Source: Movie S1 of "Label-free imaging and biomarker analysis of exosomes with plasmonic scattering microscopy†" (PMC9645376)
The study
The authors build a plasmonic scattering microscope on a prism-coupled surface plasmon resonance system, to image exosomes (small extracellular vesicles) and measure their surface proteins without labels.

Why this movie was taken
It is part of the calibration with particles of known size, before exosomes are used. No cells or vesicles are filmed. Polystyrene nanoparticles, 93.7 nm in diameter, in PBS buffer are flowed over a bare gold-coated glass slide. There is no dye: 660 nm laser light excites plasmonic waves on the gold, and a 10× dry objective above collects the light scattered by objects at the surface. Left panel, "Integration": the integrated image (the text does not explain how it is computed). Right panel, "Differential": each image minus the previous one. The printed clock runs from 0.00 to 2.88 s over 49 frames, about 0.06 s apart. Scale bar 200 µm.

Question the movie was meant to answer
Can single nanoparticles be detected at the gold surface, and when and where do signals appear in each panel over time?

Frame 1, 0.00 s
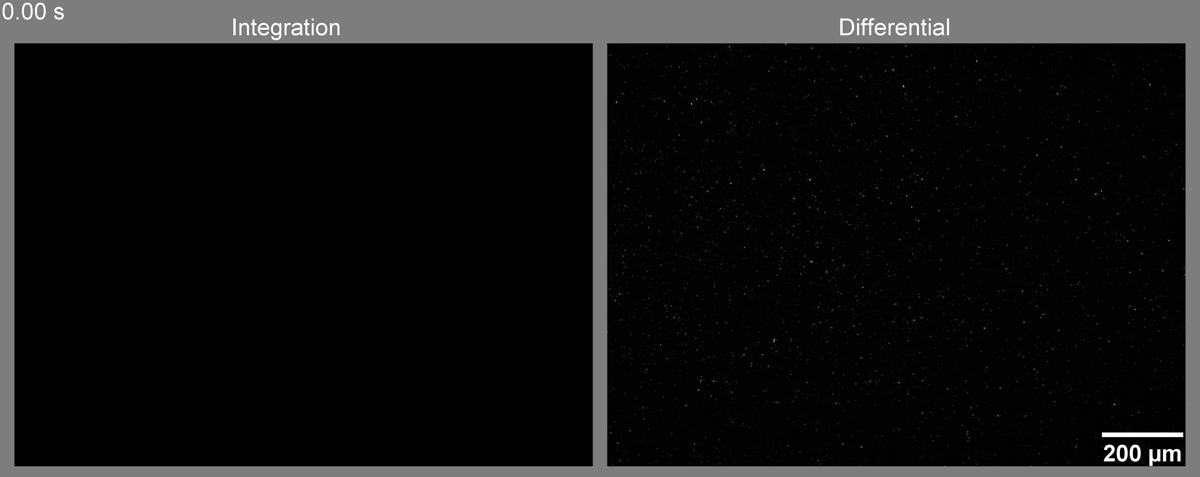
The system is a suspension of 93.7 nm polystyrene beads meeting a bare gold surface in PBS. The beads stand in for exosomes, which overlap them in size but generally have a lower refractive index and so scatter less. Laser-driven plasmonic waves hold light close to the gold, typically within a couple of hundred nanometres, so a bead scatters strongly only when diffusion and flow bring it almost into contact. A bead this size should diffuse roughly 0.7 µm along one axis in 0.06 s, enough to enter or leave this layer between images. The experiment asks whether single beads can be seen as they arrive, and whether they stay.

Beads are probably already reaching the gold: the differential panel holds many separate points, uneven in brightness and scattered across the whole field. Each point marks scattering that rose since the previous image, so it could be a bead sticking or one briefly visiting; some of the faintest may be noise. The integration panel is black, even close up, so it has no accumulated signal yet. That probably reflects a zeroed starting reference rather than bead-free gold, since beads bound earlier would be subtracted away.

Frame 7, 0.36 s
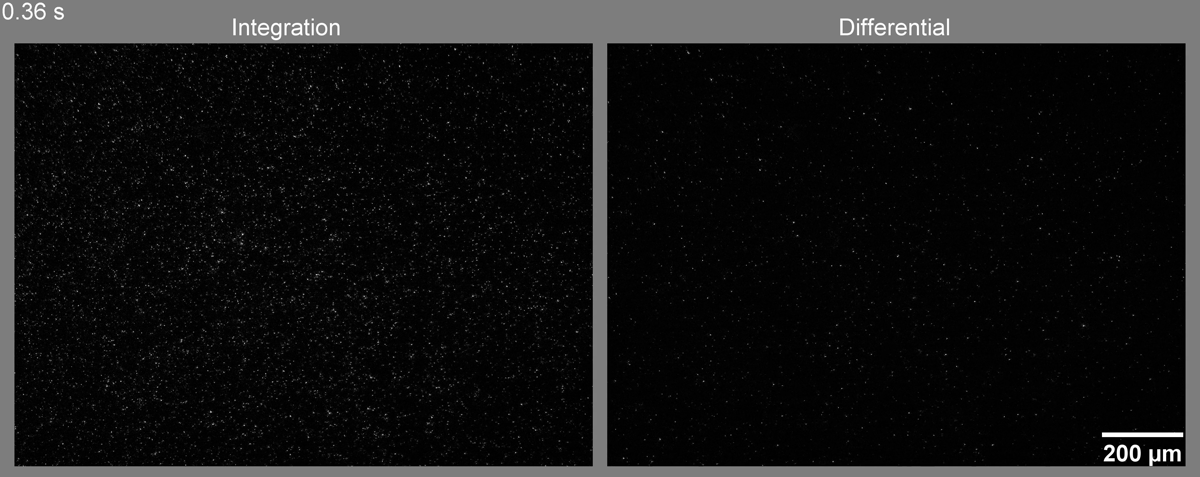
Beads keep reaching the gold across the whole field, and many probably stick. The integration panel fills steadily from black to thousands of separate points in 0.36 s, while the differential panel shows a different sparse set of points in each image. PBS salt should screen the charge repulsion between bead and gold to about a nanometre, letting van der Waals attraction hold beads that touch. The points remain far apart compared with bead size, so crowding should barely limit binding yet.

Bright points in one differential image reappear at the same positions in the next integration image, which supports a running sum that started from zero. Points then stay put there, as stuck beads would, but a sum that kept only rises would also preserve brief visits, so retention is not proven. The points are denser toward the left and centre, perhaps through uneven plasmonic excitation or bead delivery.

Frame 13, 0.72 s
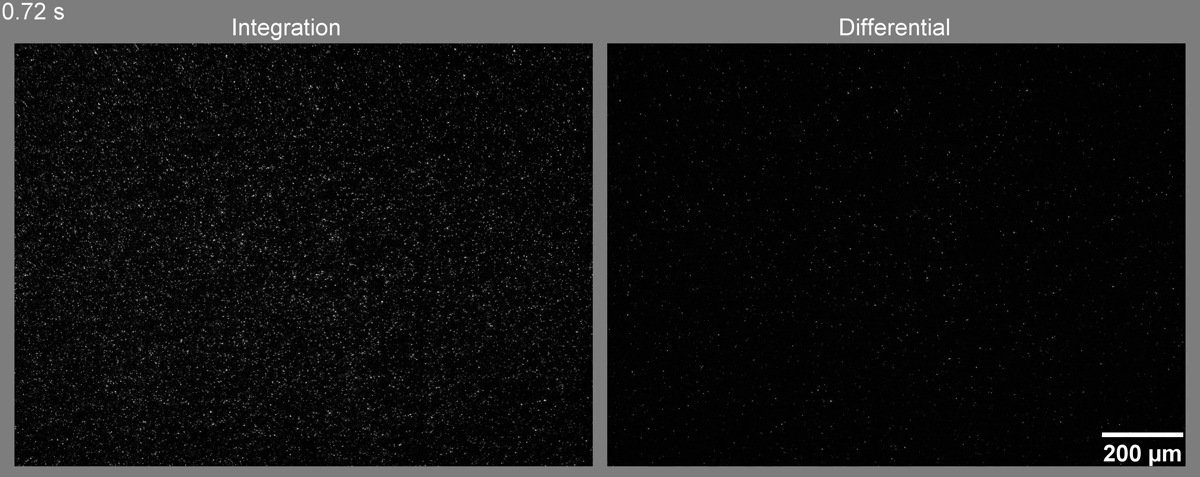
Beads keep arriving at the gold with no clear sign of slowing. New points fill the gaps in the integration panel, while each differential image still holds a sparse, changing set. At roughly 4.7 µm²/s, a bead diffuses only about 2.6 µm along one axis in 0.72 s, so the arrivals probably come from liquid within a few micrometres of the surface, with flow renewing the supply.

The gold remains almost empty. Even 10,000 beads would cover about 0.005% of this roughly 1.5 mm² field, so free sites should not limit binding. Their blurred images, micrometres wide, will overlap long before the beads touch, and single-bead counting may then depend on the differential panel.

The brighter points present at 0.36 s remain in place, with no visible drift along the flow. This fits firm sticking rather than rolling, although the accumulated signal still cannot rule out departures. The denser left and centre persist, so a lasting unevenness in excitation or delivery is likelier than chance.

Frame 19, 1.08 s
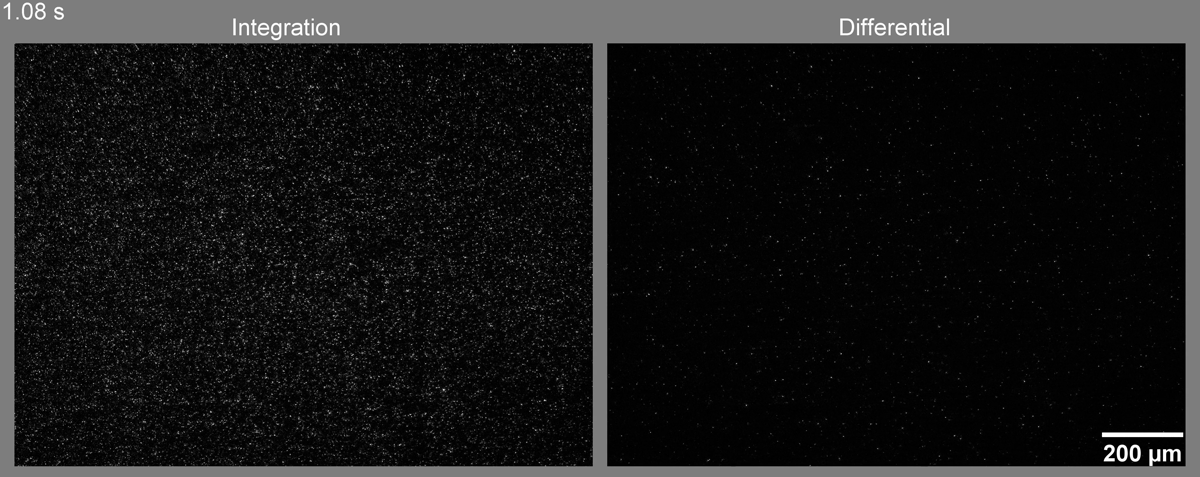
Beads go on reaching the gold at what looks like a similar pace, each differential image still showing a sparse, reshuffled set of points across the field. If beads were binding from still liquid, arrivals would slow as the layer next to the gold was depleted. The lack of an obvious slowdown therefore suggests that flow had set up a steady supply before the clock started, although one second is short for seeing a decline.

Bright points already present at 0.72 s hold their positions and do not clearly keep brightening, while fainter points fill the gaps between them. A bead that sticks should add its signal once and then cancel out of later differences, so this fits single binding steps, though it does not exclude departures. In the left and centre, neighbouring points now begin to run together in the integration panel. This is optical overlap between beads probably still micrometres apart, so the differential panel is becoming the better place to separate individual arrivals.

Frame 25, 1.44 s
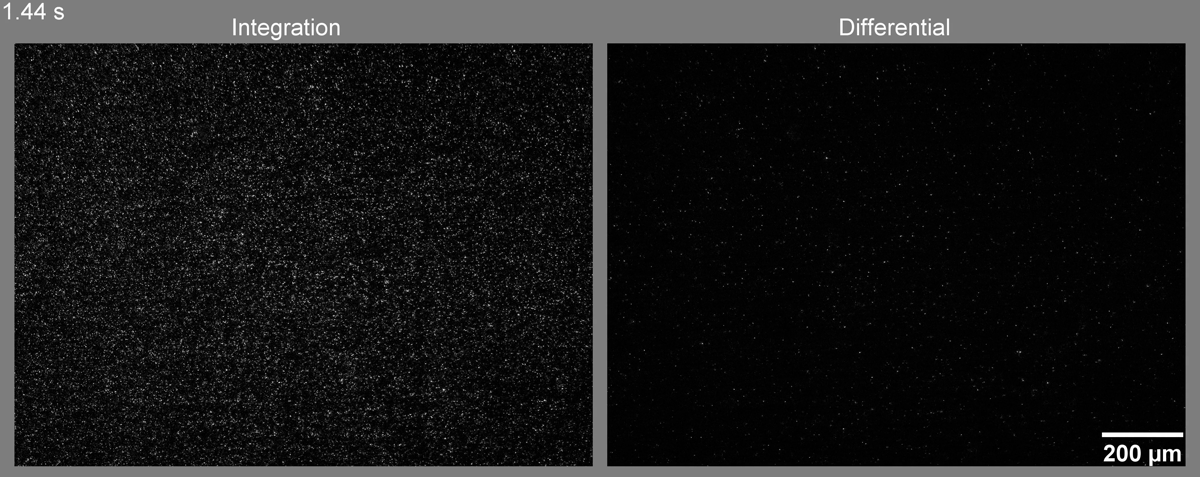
Beads keep reaching the gold, with no burst or pause: every differential image still holds a sparse, changed set of points, including bright and faint ones. The number of points varies between images, as expected for independent random arrivals, so I would not read the dimmer latest image as a slowdown.

Most of these beads seem to stay. Total signal in the integration panel rises by about a quarter over this interval, and bright points grow from roughly 560 to 910, while only one of those bright at 1.08 s loses more than 30% of its signal. The number of separate points hardly rises, because many new beads now land within the blurred image of an earlier one. The gold is therefore still collecting beads even where the panel looks full.

The beads are nearly uniform in size, so the uneven brightness of single arrivals probably has other causes. One is timing: about 15% of the brighter points continue at the same spot in the next differential image, against 2% expected by chance. A bead landing partway through an exposure would split its signal in this way.

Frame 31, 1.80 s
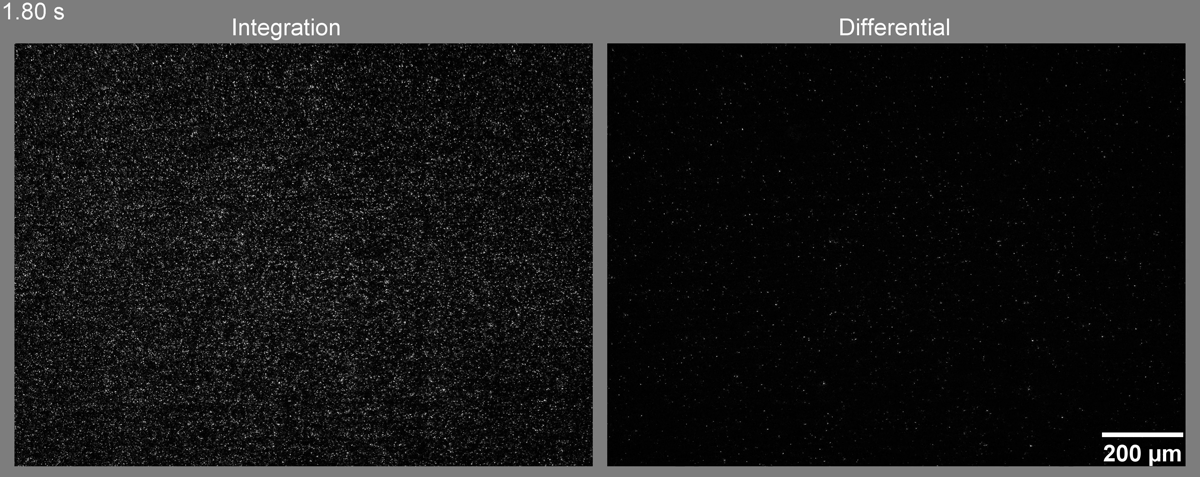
Beads are still accumulating on the gold, at much the same pace. Each differential image holds a fresh, sparse set of about 900 to 950 points, and the integration panel gains about 18% in total signal between 1.44 and 1.80 s. Its bright points increase from roughly 910 to 1,310, and only two of the earlier ones lose more than 30%.

The panel looks unchanged at first glance because the number of points that can be told apart has stopped rising, at about 6,000. Beads now lie some 7 to 8 µm apart on average and each appears about 4 µm wide, so new arrivals brighten or bridge existing spots. This is crowding of the images; the beads themselves still cover only about 0.01% of the surface.

Both bright and faint differential points leave a lasting rise at the same place in the integration panel. A bead passing briefly through the plasmonic field, or a noise spike, should cancel out of a signed sum at the next image, so most of these signals are probably beads that stick. If the panel kept only rises, this argument would be weaker.

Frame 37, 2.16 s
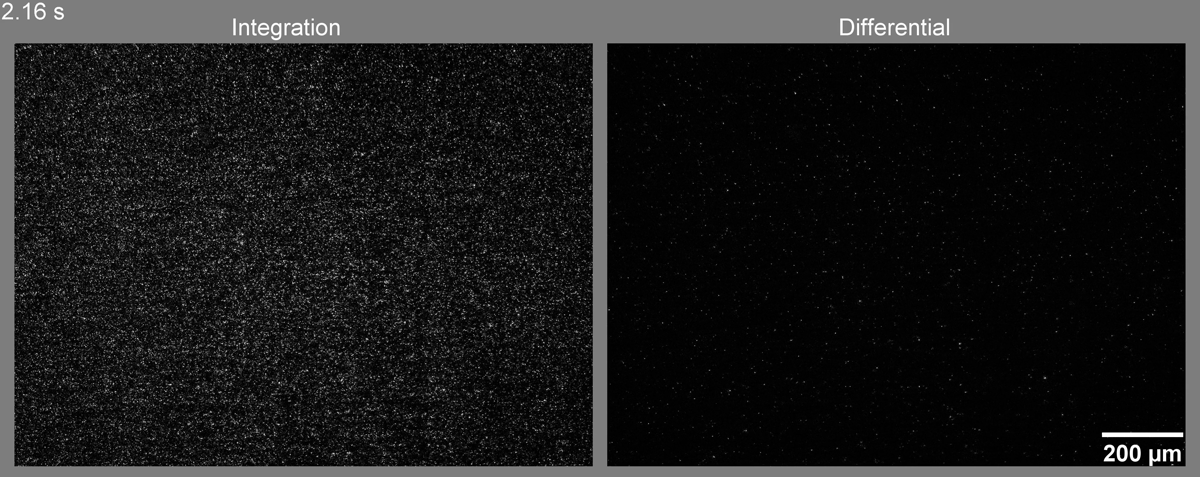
Beads keep sticking to the gold and a few now appear to leave. The integration panel gains a further 15% or so in total signal, its bright points grow from about 1,310 to 1,680, and each differential image again holds over 900 new points. Only five of the points bright at 1.80 s lose more than 30% by 2.16 s.

The losses are rare but sharp: a spot drops within an image or two and stays dim. In the integration panel, clear lasting falls are about 2% as common as clear rises. In other surface-plasmon imaging, nanoparticles leaving a surface give negative differential images (PMC5061841), which the black background here probably hides. Some of these falls may therefore be departing beads, while others may be interference between neighbouring beads or compression of the crowded image.

That the panel can fall at all suggests it carries losses as well as gains. The rarity of falls then points to firm attachment within this short time, as expected when salt lets van der Waals attraction hold beads to the gold.

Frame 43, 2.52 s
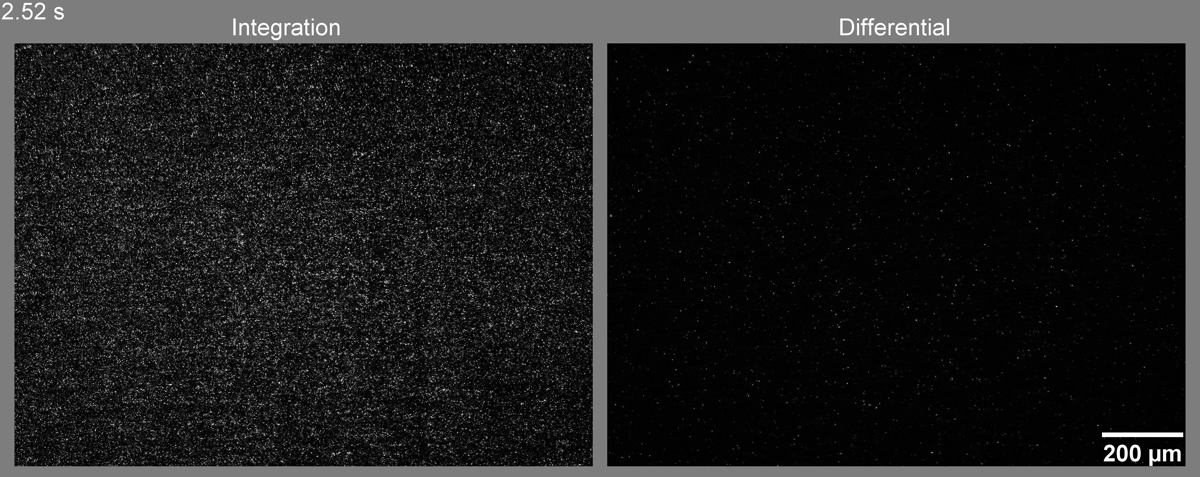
Beads go on attaching to the gold without slowing. The integration panel gains about 13% in total signal between 2.16 and 2.52 s, and its bright points increase from about 1,680 to 2,020. Each differential image brings roughly 930 to 990 points, if anything slightly more than at the start. Free sites and bead supply are therefore not yet limiting. Signal added on top of an already bright spot gives a smaller step than on dark gold, so the panel now understates new arrivals in crowded places.

The two panels agree on where beads land. In both, the far right quarter of the field holds only about a fifth of the signal or points, and the left and centre hold more. Single arrivals are only slightly dimmer at the right, so uneven bead delivery or attachment probably contributes to the pattern. Slightly weaker excitation there could also push some faint arrivals below detection.

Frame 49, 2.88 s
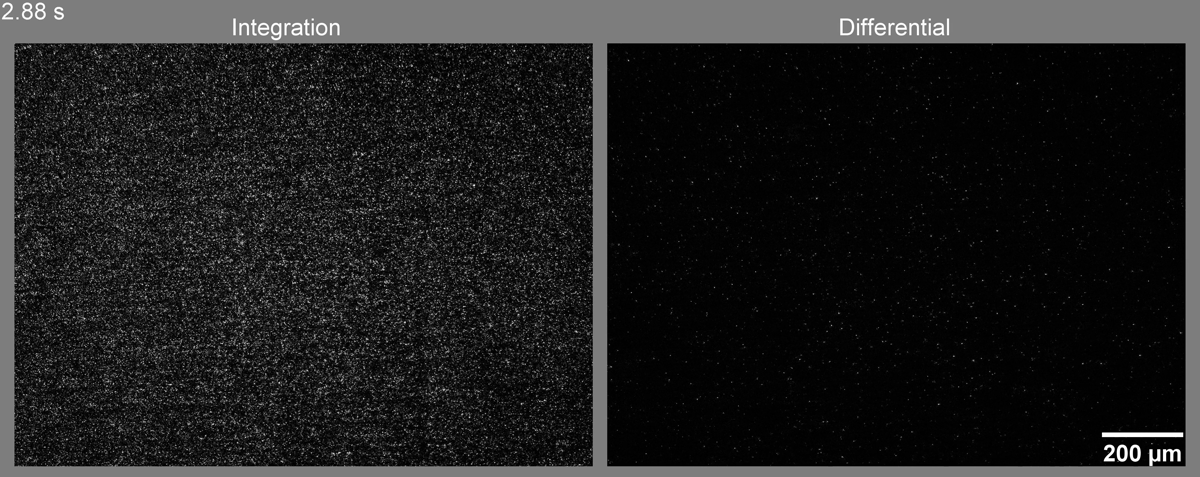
Beads are still arriving and staying as the clip ends. The integration panel gains about another 10% in total signal from 2.52 to 2.88 s, with bright points rising from about 2,020 to 2,380 and only one earlier one losing more than 30%. Each differential image holds about 970 to 1,040 separate points. Over the whole clip roughly 40,000 arrivals have been detected, after allowing for those split between two images, or about 10,000 per mm² of gold each second. That many beads would cover only about 0.02% of the gold.

Bare gold also scatters light, because its nanometre-scale roughness gives a fixed background that subtraction should remove. The integration points appear in single steps at new places with no measurable drift, which fits arriving beads better than leftover speckle. A bead-free control would still be needed to prove it.

The movie supports detection of single 93.7 nm beads as they reach the surface. In the differential panel they remain well separated throughout; in the integration panel they merge as they build up, so counting there would miss many.

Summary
Polystyrene beads in PBS diffuse and flow over bare gold, where plasmonic waves confine light close to the surface. A bead entering this thin layer scatters strongly. If it touches, van der Waals attraction can hold it, because salt screens charge repulsion; in other work, 100 nm polystyrene beads bound a like-charged surface once salt was added (PMC5061841). Beads were probably arriving from the first image: at 0.00 s the differential panel already held about 860 points while the integration panel was black. Each later image brought a similar new set, rising slightly to about 1,000 by 2.88 s. The integration panel gained signal in every interval to the end, and most points kept theirs once they appeared. By about 1.4 s the points began to overlap so much that the number of separate ones stopped rising near 6,000, which makes the panel look level although beads keep accumulating. Clear falls were rare, about 2% as common as rises, and may include a few departures. Beads would cover only about 0.02% of the gold at the end, so the crowding is of images, not of beads.

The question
The movie answers yes, with one reservation. Separate point-like signals consistent with single beads appear in every differential image from 0.00 to 2.88 s, across the whole field, at changing positions and at a nearly steady rate of about 10,000 per mm² per second. They are somewhat fewer at the far right. In the integration panel, signal is absent at 0.00 s, reaches about 3,800 points by 0.36 s, and then grows steadily to the end with the same left and centre bias, while points increasingly merge. Both bright and faint differential points leave lasting rises at the same places, which argues against noise and brief visits. That each point is one bead is not proven: there is no bead-free control, and pairs of beads could contribute.

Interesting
1. Almost everything that appears stays for the rest of the clip. Beads probably stick firmly within one or two images of contact, though an integration that discards most losses could look similar. Confidence is moderate, because some falls are recorded. Raw images showing negative differences, and tracking of points through a buffer wash, would test this.

2. Single signals vary in brightness although the beads are nearly uniform. Arrival partway through an exposure explains some of it, since about 15% of the brighter points continue into the next image against 2% by chance. Height above the gold and local field strength could add more, and all would blur any sizing of exosomes. I am confident of the spread, less so of its causes. Summing each bead over several images, and comparing exposure times, would help.

3. Arrivals do not slow over 2.9 s and even rise by about 15%. Flow may keep renewing the liquid next to the gold, or attachment may be slow enough that this liquid is never depleted; a slow gain in detection is also possible. Confidence is low on the cause. Repeating the run at several flow rates and bead concentrations would separate these.

